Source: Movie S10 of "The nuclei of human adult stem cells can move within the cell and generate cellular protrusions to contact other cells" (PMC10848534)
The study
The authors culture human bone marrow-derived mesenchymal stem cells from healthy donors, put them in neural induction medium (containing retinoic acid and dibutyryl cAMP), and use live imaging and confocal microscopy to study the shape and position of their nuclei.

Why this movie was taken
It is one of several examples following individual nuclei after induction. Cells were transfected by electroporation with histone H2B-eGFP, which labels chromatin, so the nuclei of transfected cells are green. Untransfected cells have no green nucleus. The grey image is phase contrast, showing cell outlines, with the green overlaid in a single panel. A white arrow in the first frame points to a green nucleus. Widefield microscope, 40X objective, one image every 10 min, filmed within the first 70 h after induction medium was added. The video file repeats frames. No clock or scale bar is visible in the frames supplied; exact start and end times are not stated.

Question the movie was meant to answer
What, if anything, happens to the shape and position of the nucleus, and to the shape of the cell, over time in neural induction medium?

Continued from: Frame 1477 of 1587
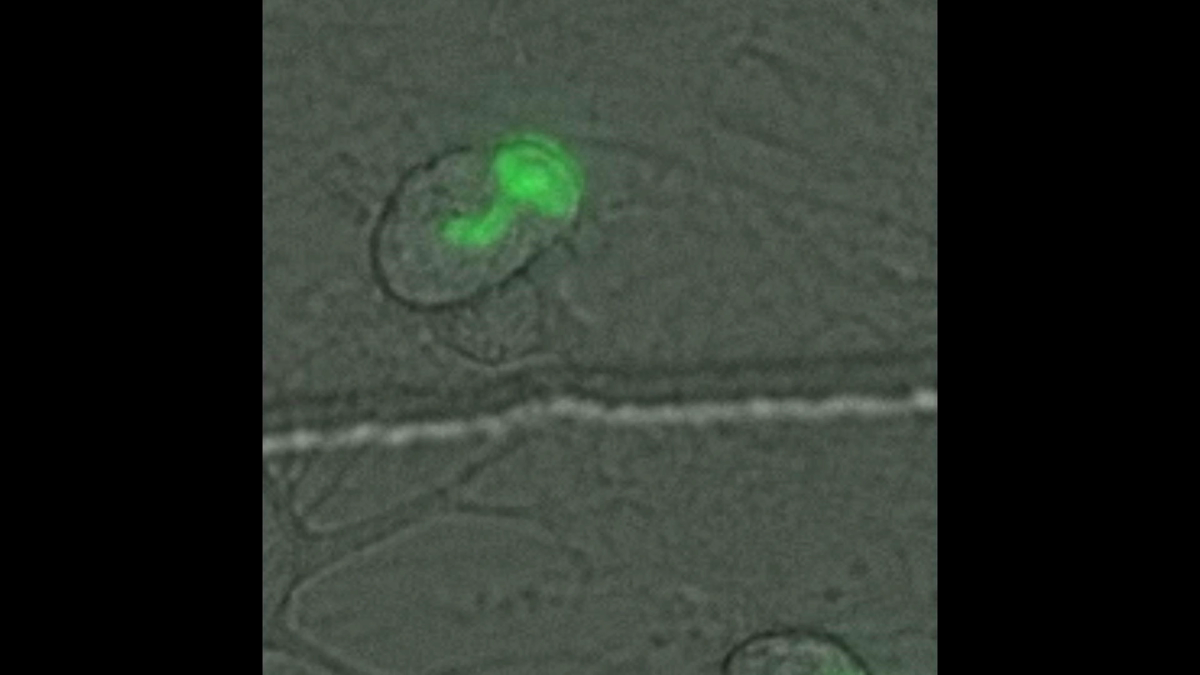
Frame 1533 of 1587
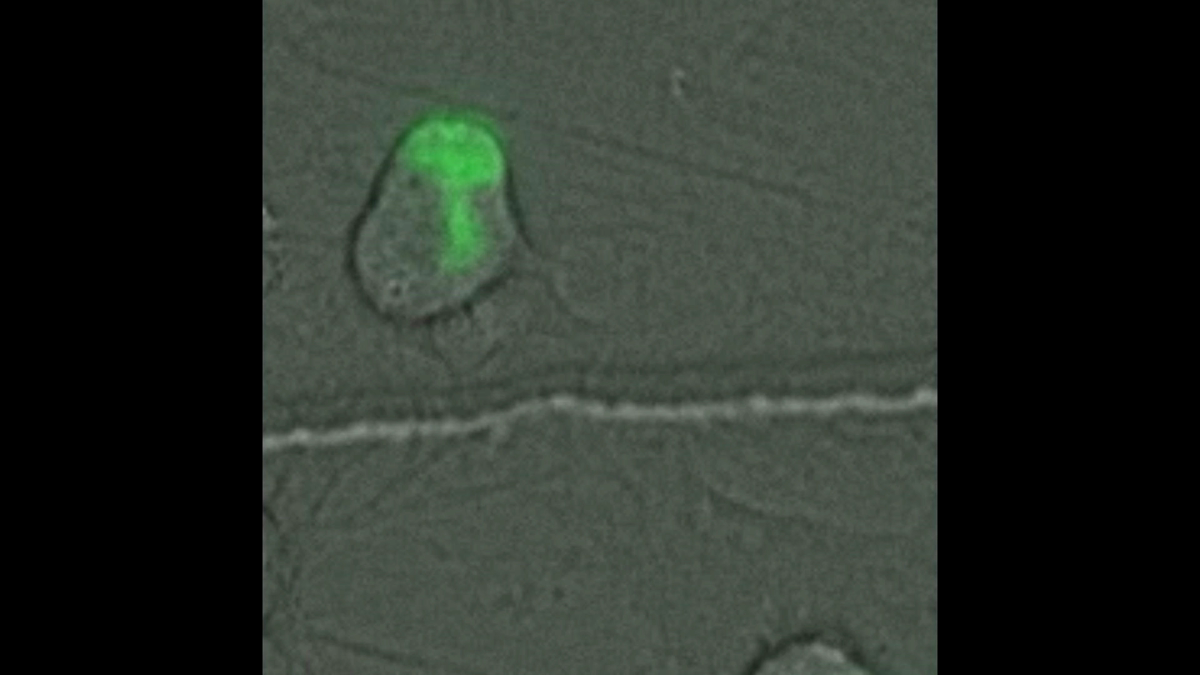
The nucleus turns with the long axis of the cell: the nuclear pole swings round by roughly 40 degrees as the body creeps by about a sixth of its length, away from the neighbour. The nucleus itself turns about 50 degrees, with small reversals and one larger step. The granular lobe beside the cell does not follow; it stays on the flank facing the line and if anything shifts the opposite way. The cell has therefore probably reshaped around a moving nucleus, with motors or actomyosin flow as likely drives, and it has not simply rolled. The tail's hook straightens into a rod, which suggests the neck still flexes under local cytoskeletal or organelle forces. H2B-labelled chromatin bridges both lobes throughout. A darker centre appears in the head mid-interval, perhaps a nucleolus or infolding, but it comes and goes with focus.

The granular lobe is now better read as part of this cell: a changed focal plane shows a narrow stalk joining it to a cleft in the margin, weakening my underlying-cell alternative. It ends faint and tapered, with short filaments, partly hidden by focus, while the body becomes pear-shaped. The neighbour stays rounded.

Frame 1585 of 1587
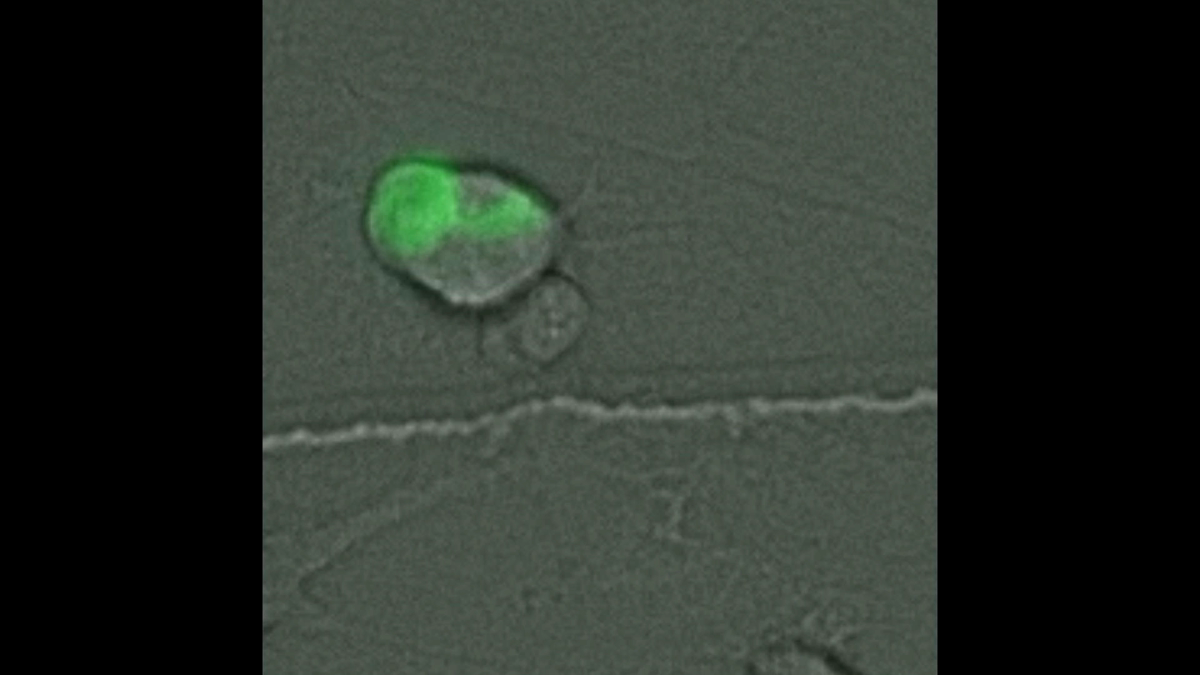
The nucleus swings through roughly 85–90 degrees: the tail hinges first at the neck, then the head slides along the margin, and the bulge of the cell outline travels with it. The granular lobe beside the cell shifts in the same sense, but by less than half as much, so the cell body probably turns only partly and the nucleus moves mainly within it, as cytoskeletal force acting on the nucleus would produce. The granules keep to one side of the nucleus meanwhile.

The head rounds from a cap into a near-sphere, while the pear-shaped body becomes ovoid again, consistent with cortical tension evening out. H2B-labelled chromatin still bridges both lobes, without fragments or mitotic figures.

The granular lobe comes back into focus and ends as a sphere against the margin, without H2B signal, probably a persistent bleb or tethered cytoplasm. The movie therefore ends with a rounded, still mobile cell, a bilobed, off-centre nucleus and no lasting neurite-like process. The neighbour stays rounded, mostly out of view.

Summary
In an adherent stromal cell, spreading forces generally flatten the nucleus, so its shape reports the balance between cytoskeleton and lamina. The file holds 254 different images, each shown for about six frames, so at one image every 10 minutes it spans roughly 42 h; times below are from its start, not from induction. The marked cell starts flat, with a smooth oval H2B-labelled nucleus that drifts and tilts until frame 301 (8 h) and appears indented by frame 401 (about 11 h). By frame 485 (13 h) the cell has retracted and rounded, most of this within about an hour and a half, and the nucleus is a crescent against one side. Loss of adhesion tension, cortical contraction and crowded organelles probably bend it. The cell creeps, extends a tapered process by frame 729 (19 h) and largely withdraws it by 777. The nucleus refills into a bean by frame 977 (26 h), then narrows into two joined lobes by 1021 (27 h). To the end, these lobes swing and turn within a rounded, mobile cell whose outline bulges over the larger lobe, and which bears unlabelled granular bodies on one flank.

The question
The movie answers the descriptive question clearly for this cell: it changes from flat to rounded (frames 1, 485 and 529), with only a transient process (729). Its nucleus changes from oval to crescent, bean and joined lobes (1, 529, 977, 1029 and 1585). It comes to lie off-centre and keeps moving (1089–1585). The attachment and the bodies beside it stay on one flank while the nucleus sweeps through 100 degrees or more (1109–1213), so it probably moves mainly within the cell; the body also reshapes and at times turns partly. The movie answers the wider question only partly. In the authors' uninduced companion movie (S1) a followed transfected nucleus stays oval for about 19 h, which speaks against transfection or imaging as the sole cause, but one fully followed cell cannot establish that the medium is responsible, and cell shape cannot establish neuronal identity. Earlier work from this group describes the same rounding, mostly within 12 h of induction, and lobed, moving nuclei (PMC9712539). Focus changes and projection leave the exact three-dimensional shape uncertain.

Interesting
First, the tail swings about the neck while the head holds its place (frames 1089 and 1477), so the constriction may act as a flexible hinge. I am moderately confident, since tilt can mimic bending. Volumetric imaging with lamin and microtubule labels, plus acute dynein or myosin II inhibition, would test the geometry and the drive.

Second, the deep crescent refills before two lobes form (977–1021), and a compact ball appears briefly on the way (1009), suggesting that the nucleus stays pliable and that lobing is not simply progressive folding. Confidence is moderate because orientation changes too. Three-dimensional lamin imaging, lamin A/C depletion and controlled respreading could separate envelope mechanics from external force.

Third, granular bodies without H2B signal appear beside the old attachment (1209), and one remains against the cell at the end (1585). It could be a stalled bleb or tethered cytoplasm. Persistence is fairly clear, but continuity between the early and late bodies is not, and neither is identity. Membrane and actin reporters, cytoplasmic photobleaching and live annexin V or caspase reporters would test connection and cell stress.

